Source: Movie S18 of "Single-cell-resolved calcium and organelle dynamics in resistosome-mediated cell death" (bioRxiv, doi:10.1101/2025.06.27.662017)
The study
The authors use a copper-inducible system in Nicotiana benthamiana leaves to switch on a pathogen effector (AVRblb2). The sensor receptor Rpi-blb2 detects it and activates the helper immune receptor NRC4, a route to hypersensitive cell death. They film organelles in single leaf epidermal cells as this proceeds.

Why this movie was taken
It follows the tonoplast (vacuole membrane) in three dimensions. Leaves transiently express Rpi-blb2, copper-inducible AVRblb2, NRC4-GFP and the tonoplast marker AtTPK1-mOrange2; copper was given two days after agroinfiltration. Confocal stacks are shown as projections. Four panels show the same field, left to right: TPK1-mOrange2 (magenta); NRC4-GFP (yellow) with plastids (cyan); the merge; the merge with contrast enhanced. The printed clock, read as h:min:s, runs from about -27 to +22 min, with about 1.7 min between frames; time zero is a reference point the authors set from the appearance of the NRC4-GFP signal, not the time of copper addition. Scale bar 20 µm.

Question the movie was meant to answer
What, if anything, happens to the tonoplast and to NRC4 distribution over this period, and how are the two related in time?

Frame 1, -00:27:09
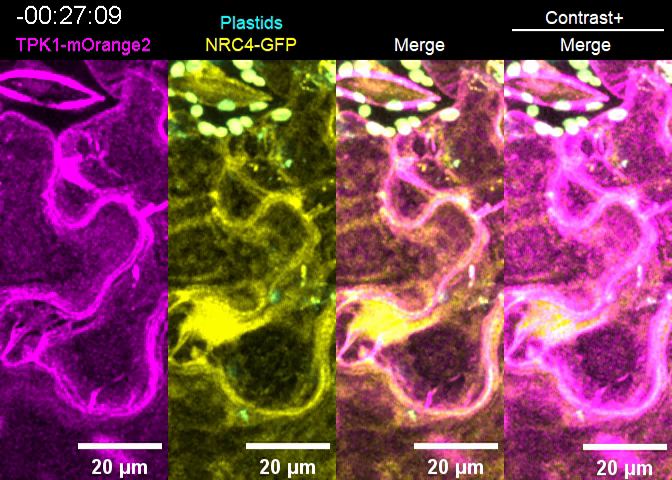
These are epidermal pavement cells, interlocked like jigsaw pieces, with a stomatal guard-cell region ringed by plastids above them. A pavement cell is mostly vacuole. Its tonoplast, marked by the potassium channel TPK1, holds the solutes that support turgor and keeps acidic, hydrolase-rich sap away from a thin layer of cytoplasm. When Rpi-blb2 senses AVRblb2, it activates the helper NRC4. From other work, activated NRC4 assembles into a resistosome at the plasma membrane, where it is thought to let calcium in and drive cell death. The experiment asks whether the tonoplast changes during this response, and whether it does so before, with or after NRC4 redistribution.

At this point the cells still look intact. TPK1 forms continuous paired contours along shared borders, as expected for two neighbouring tonoplasts separated by cytoplasm and wall, and strands or folds of the membrane remain sharp. NRC4 is largely diffuse, following the cortical cytoplasm and filling one large pool beside the vacuole, probably cytoplasm gathered around the nucleus. The vacuole lumen next to it stays comparatively dark, so compartmentation appears to hold. NRC4 shows no clear, widespread clustering at the cell edge, consistent with a largely resting population, though localization alone cannot exclude early activation.

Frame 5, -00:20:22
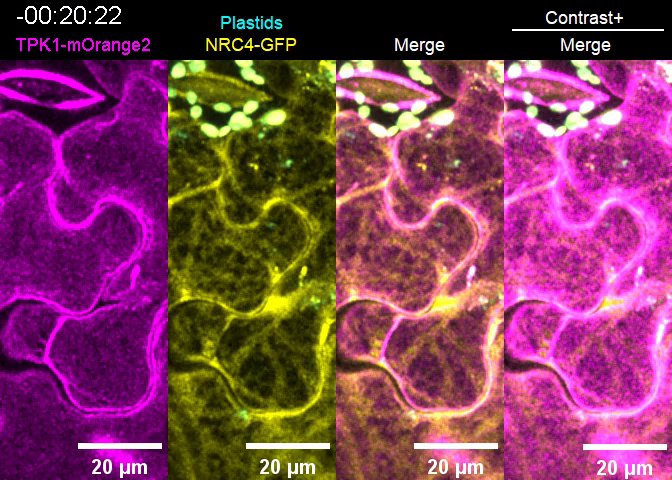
The pavement cells are still streaming and remodelling their vacuoles, so they are alive and energised rather than collapsing. The large NRC4-rich pool shrinks within about two minutes and is then gone. Thin cytoplasmic strands cross the lower cell, changing position from one time point to the next, and a smaller pool finally gathers at the junction with its upper neighbour. Actin–myosin streaming probably carries this cytoplasm. So the first pool is better read as mobile cytoplasm than as a fixed perinuclear mass, although a nucleus could have moved out of view with it.

The tonoplast reshapes alongside: the folds in the lower cell's left lobe disappear, TPK1 contours become smoother, and a TPK1-lined sheet or strand now spans that lobe. No lasting break or fragmentation appears. NRC4 remains in a cortical meshwork and strands, without persistent new puncta. In other plant cells, a strong rise in cytosolic calcium arrests streaming, so its persistence here argues against severe calcium overload yet. Any early activation of NRC4 remains invisible.

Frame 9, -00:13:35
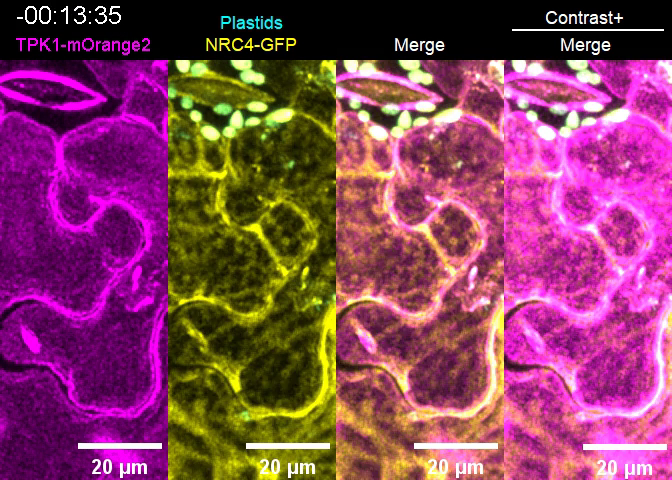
The pavement cells keep rerouting cytoplasm through their vacuoles, with the tonoplast fusing and reshaping around it fast enough to keep the sap contained. In the lower cell, the NRC4-rich pool at the upper junction spreads into branching strands by -18:40, then into broad cytoplasmic sheets in the left lobe and a pool at the right margin. By -15:17 one swollen, TPK1-lined strand spans the cell; by -13:35 it is gone, as is the earlier partition across the lobe. A compact TPK1-rich spindle with little NRC4 remains in that lobe, probably folded tonoplast or a strand remnant. In the upper neighbour, a strand repeatedly bridges the neck of its lobe.

NRC4 and TPK1 move together here because transvacuolar strands are cytoplasm sheathed in tonoplast, so their overlap does not show NRC4 binding that membrane. NRC4 still forms no lasting puncta, and the bounding tonoplast stays continuous. This remodelling comes and goes without net progression, so it need not be a death response.

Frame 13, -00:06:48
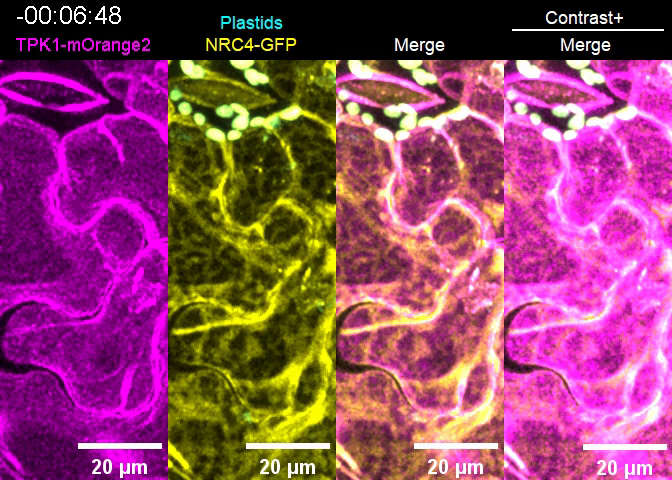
The pavement cells are still moving cytoplasm actively, so the NRC4 pathway has not visibly stopped streaming or opened the vacuole less than seven minutes before the reference time. In the lower cell, the TPK1-rich spindle disappears by -11:53, and only a thin membrane partition crosses the lobe. By -08:29 an NRC4-rich, TPK1-bordered swelling has entered that lobe; by -06:48 a long, narrow strand crosses it instead. Such a bulge is probably cytoplasm travelling inside a tonoplast sleeve, which thins once the load passes.

Cytoplasm also spreads from the lower cell's right margin into broad webs around a small TPK1-lined pocket of vacuole. No lasting border separates this cell from the region beneath the stoma, so the two are probably one cell wrapping around its neighbour's lobe. That upper region gains a strand below the stoma, while a bright NRC4 pool at the neighbour's lobe lasts a single time point. NRC4 looks more reticular now, but without widespread new puncta. Borders are softer too, and the dark gap beside the left lobe comes and goes, so a focal shift may contribute; this is not yet evidence of resistosome clustering or tonoplast failure.

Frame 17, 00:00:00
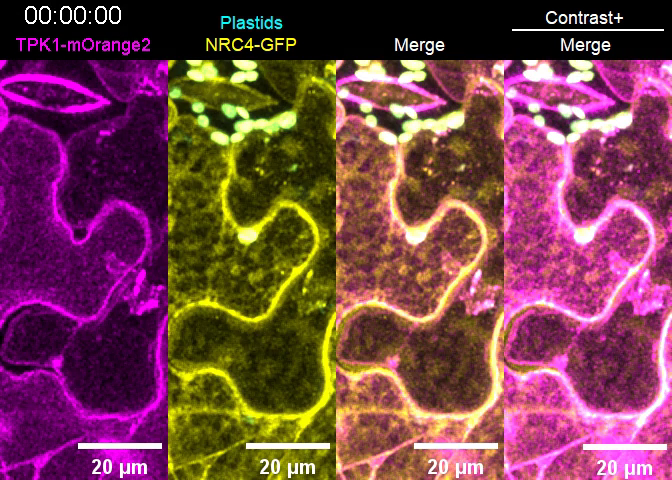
One pavement cell now departs from the earlier reversible streaming. Its NRC4 meshwork gives way to a smooth, nearly continuous rim, and TPK1 over its face falls to about half. The upper lobe begins to darken by -01:42 and both parts are dark by 00:00. The neighbour between them loses only about a fifth of its TPK1 signal and keeps its meshwork, so a field-wide focus shift or bleaching cannot account for most of the change. This near-synchrony, like the missing border, supports one cell wrapping around the neighbour's lobe.

The rim fits NRC4 moving to the plasma membrane, as expected on activation, but cytoplasm pressed to the margin, or this cell's surface sinking, could look similar. In the left lobe, TPK1 now lies just inside the NRC4 rim, so the tonoplast has probably begun to withdraw from the periphery. A TPK1 partition still crosses the neck where an NRC4-rich strand stood at -01:42, but it now carries little NRC4. No break is resolved, and the faint, even NRC4 haze does not prove leakage. An NRC4-rich body, perhaps a nucleus with cytoplasm, has sat against the upper lobe's tip since -01:42. It bulges into the neighbour and indents that cell's tonoplast, so it probably belongs to the neighbour and says little about streaming in the changing cell.

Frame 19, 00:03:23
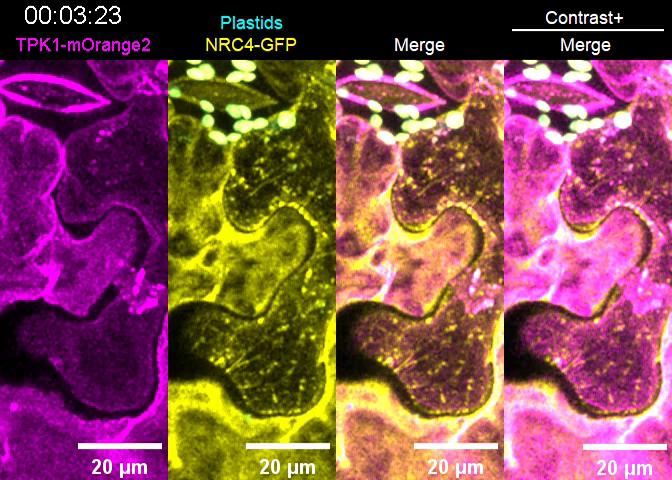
The lobe-wrapped pavement cell now draws its tonoplast back from the cell edge and gathers NRC4 into puncta at nearly the same time. By 01:41 TPK1 lies about 1 µm inside the NRC4 rim along the lower flank, and by 03:23 more than 2 µm from the edge at the upper lobe's tip, where the crescent between still carries dim NRC4. The tonoplast is therefore separating from the cell edge. The left lobe's end is dark for both markers, as it was briefly at -03:24, which instead suggests that the cell surface there is sinking out of the stack.

NRC4 puncta and streaks appear by 01:41, with beading already along part of the rim, then brighten by 03:23. This favours activated NRC4 clustering at the plasma membrane, though membrane folds could contribute. Nearly the whole NRC4 pattern now holds position from one time point to the next, whereas before it was largely replaced, so streaming has probably stopped. Water loss following ion flux could drive the withdrawal; TPK1 shows no resolved rupture.

The enclosed neighbour and the cell below respond too. Their NRC4 brightens by about half, TPK1 by about a third, and their fine meshwork becomes broad sheets and folds, perhaps as they bulge toward the deflating cell.

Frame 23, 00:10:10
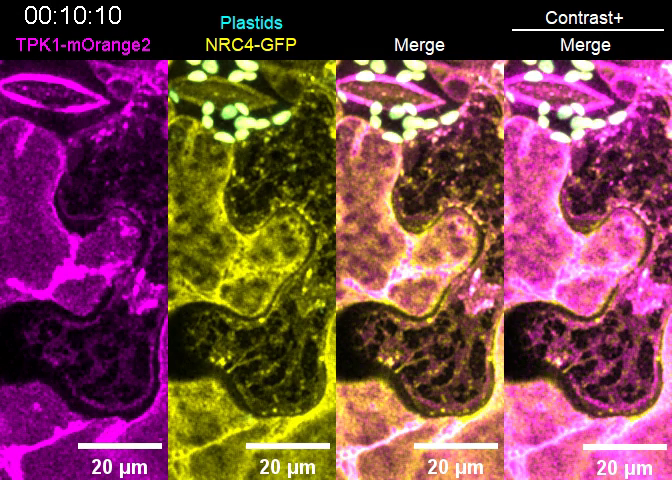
The lobe-wrapped pavement cell's tonoplast now loses its continuity as a sheet. At 05:05 TPK1 still spreads evenly over the cell's face. By 06:47 rounded gaps have opened in the lower lobe, and by 10:10 they leave a coarse net, with the upper lobe patchy too. The neighbour stays intact, so focus alone is an unlikely cause. This could be tonoplast perforating or fragmenting, but membrane pulling away from the outer surface, or swollen compartments pressing into it, would look similar. The gaps exclude NRC4 as well, so the thin cytoplasm is disrupted too. TPK1 still lines most of the lower lobe's margin, so complete collapse is not shown.

NRC4 clustering, visible by 01:41, precedes this netting by about five minutes. Puncta persist along the rim, and fixed streaks in the left lobe support arrested streaming. The TPK1-free margin narrows just as the dark left lobe returns to view for one time point, at 08:28, so its width depends on depth and is a poor measure of vacuole shrinkage.

The neighbour keeps a continuous tonoplast and builds a TPK1-bordered strand, but it is no longer remodelling as before. From 05:05 its NRC4 has settled into coarse patches that largely hold their place between time points, where earlier the pattern was replaced each time, and the strand also stays nearly put. Its streaming has probably slowed, although it has not begun netting or clustering NRC4.

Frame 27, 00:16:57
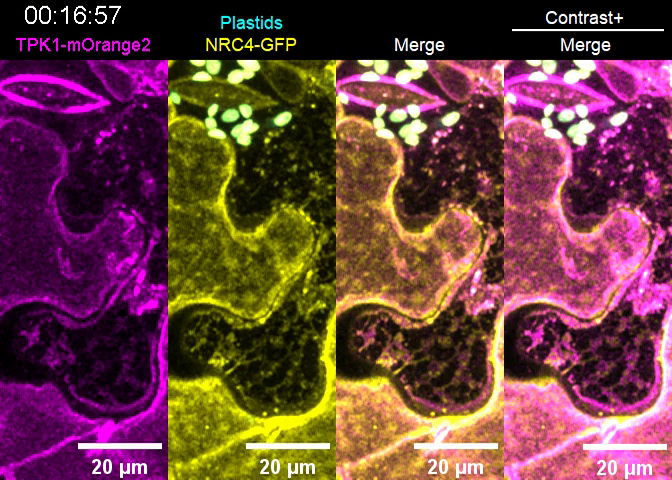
The wrapped pavement cell is now in arrested breakdown, and the cell it encloses, together with the cell below, may be starting the same sequence. In the dying cell, the coarse TPK1 net keeps the layout it had at 10:10 and only thins and dims, with scattered puncta above and no intact sheet re-forming. NRC4 streaks in the left lobe and the TPK1-rich body at the neck also stay in place, consistent with stopped streaming. The net could be perforated tonoplast, packed vesicles or collapsed membrane folds; sap release cannot be seen directly.

The enclosed neighbour was still slowly reshaping a thick TPK1-rich strand, which broadens by 13:34 and fades by 15:16. By 16:57 TPK1 over its face drops abruptly to less than half and the NRC4 pattern smooths against a crisp rim, resembling the wrapped cell at time zero. The cell below loses over a third of its TPK1 signal and its NRC4 smooths in the same step, although one strand remains; the two may even be joined out of view. No NRC4 puncta have clearly formed in the enclosed cell. However, borders sharpen across the field at this same step, so a focal shift may contribute. The wrapped cell's left tip also comes back into view, as it did at 08:28, suggesting that it had sunk out of the stack rather than been lost.

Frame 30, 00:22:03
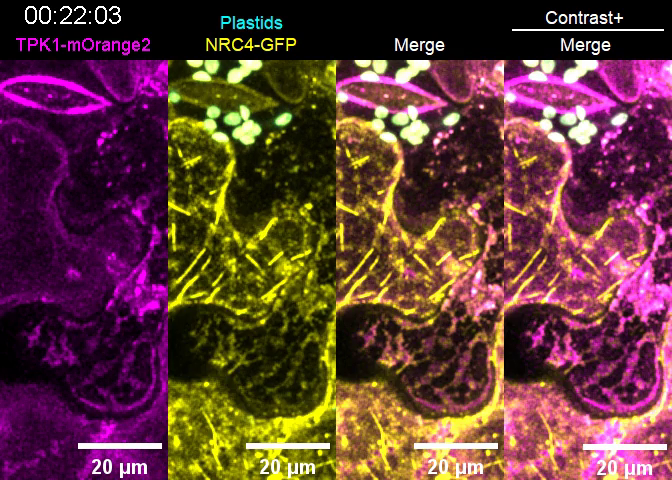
The enclosed neighbour has now entered the same sequence as the wrapped cell: its TPK1 signal stays low, so the loss at 16:57 was probably a real start and not just a focal shift. Straight NRC4 streaks, mostly 5 to 9 µm long, appear across it by 18:39, multiply and brighten by 20:21 as the haze between them dims, and then hold position. This fits NRC4 leaving a diffuse pool for fixed assemblies while streaming has stopped. The streaks largely lack TPK1, so they are not tonoplast-sheathed strands; activated NRC4 on plasma membrane or its folds is more likely. Its tonoplast has not netted by the last frame.

The cell below keeps pace. Its TPK1 strand is reduced to beads and NRC4 gathers into puncta by 18:39, and a few streaks follow by 20:21. The bright outline at the stoma does not change, but it is probably the pore rim's own wall fluorescence, because the guard-cell bodies around it, which hold the plastids, are dark for TPK1. It therefore does not report guard-cell survival.

In the wrapped cell, a complete TPK1 ring shows around the left tip only at 20:21, and the net and elongated membrane-lined compartments persist, so breakdown is partial and its appearance depends on depth. In both wrapped and enclosed cells, TPK1 changes first, NRC4 clusters within about two minutes, and netting, where seen, comes later.

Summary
Each pavement cell depends on its tonoplast to enclose the sap and on actin-driven streaming to move cytoplasm through and around the vacuole. From -27:09 to about -03:00, both continue: TPK1-lined strands and folds form and vanish, and NRC4 stays diffuse in the cytoplasm. Between -01:42 and 00:00, the cell wrapped around its neighbour's lobe loses about half the TPK1 signal over its face, and its NRC4 meshwork resolves to a smooth rim. By 01:41 its tonoplast has pulled inward by about 1 µm or more, and NRC4 puncta and streaks appear and then hold their place, so streaming has probably stopped. The adjoining cells brighten and lose their fine meshwork by 03:23, and from about 05:05 the enclosed neighbour's NRC4 pattern largely holds still, so its streaming has probably slowed. In the wrapped cell, gaps open in the TPK1 sheet by 06:47 and leave a coarse net by 10:10, which keeps much the same layout to 22:03. The enclosed neighbour and the cell below both lose TPK1 signal at 16:57. The first fills with fixed NRC4 streaks from 18:39; the second gains puncta by 18:39 and a few streaks by 20:21. Cells are probably dying with staggered onsets.

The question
The movie answers partly. The tonoplast shifts from reversible reshaping (-27:09, -13:35) to withdrawal (00:00 to 03:23), then netting (06:47 onward). NRC4 shifts from diffuse to a smooth rim (00:00), then to puncta and streaks (01:41 onward). TPK1 loss and the NRC4 rim coincide within one or two frames; NRC4 clustering follows within about two minutes and precedes netting by about five. The enclosed cell repeats the early steps (16:57 to 20:21). Strict order and cause remain open because of the 1.7-minute interval, focal shifts and few cells. Rupture and sap release are not directly shown, and no plasma-membrane marker confirms where NRC4 clusters.

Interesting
1. The enclosed cell and the cell below lose TPK1 together about 17 minutes after the wrapped cell, but the enclosed cell already seems to slow within about five minutes of it. They might receive a signal or mechanical stress from the dying cell, or simply have expressed the effector later; if they are joined out of view, they count as one cell. Staggered onset is fairly certain; spread is a guess. Mosaic expression, with sensor-free neighbours, plus laser ablation of single cells, could separate these.

2. NRC4 forms straight, fixed streaks, mostly 5 to 9 µm long and largely without TPK1. They could be receptor clusters along plasma-membrane folds, wall contacts or cortical cytoskeleton. The pattern is clear, its basis uncertain. Plasma-membrane, actin and microtubule markers, a resistosome-dead NRC4 mutant and osmotic shrinkage alone would test this.

3. The wrapped cell's upper lobe starts to darken one frame before its lower part. If these are one cell, a change could be travelling through it, perhaps a calcium rise or water loss; unequal depth could mimic this. Confidence is low. Faster stacks with a calcium sensor and a vacuolar-lumen dye would help, also showing whether sap escapes.

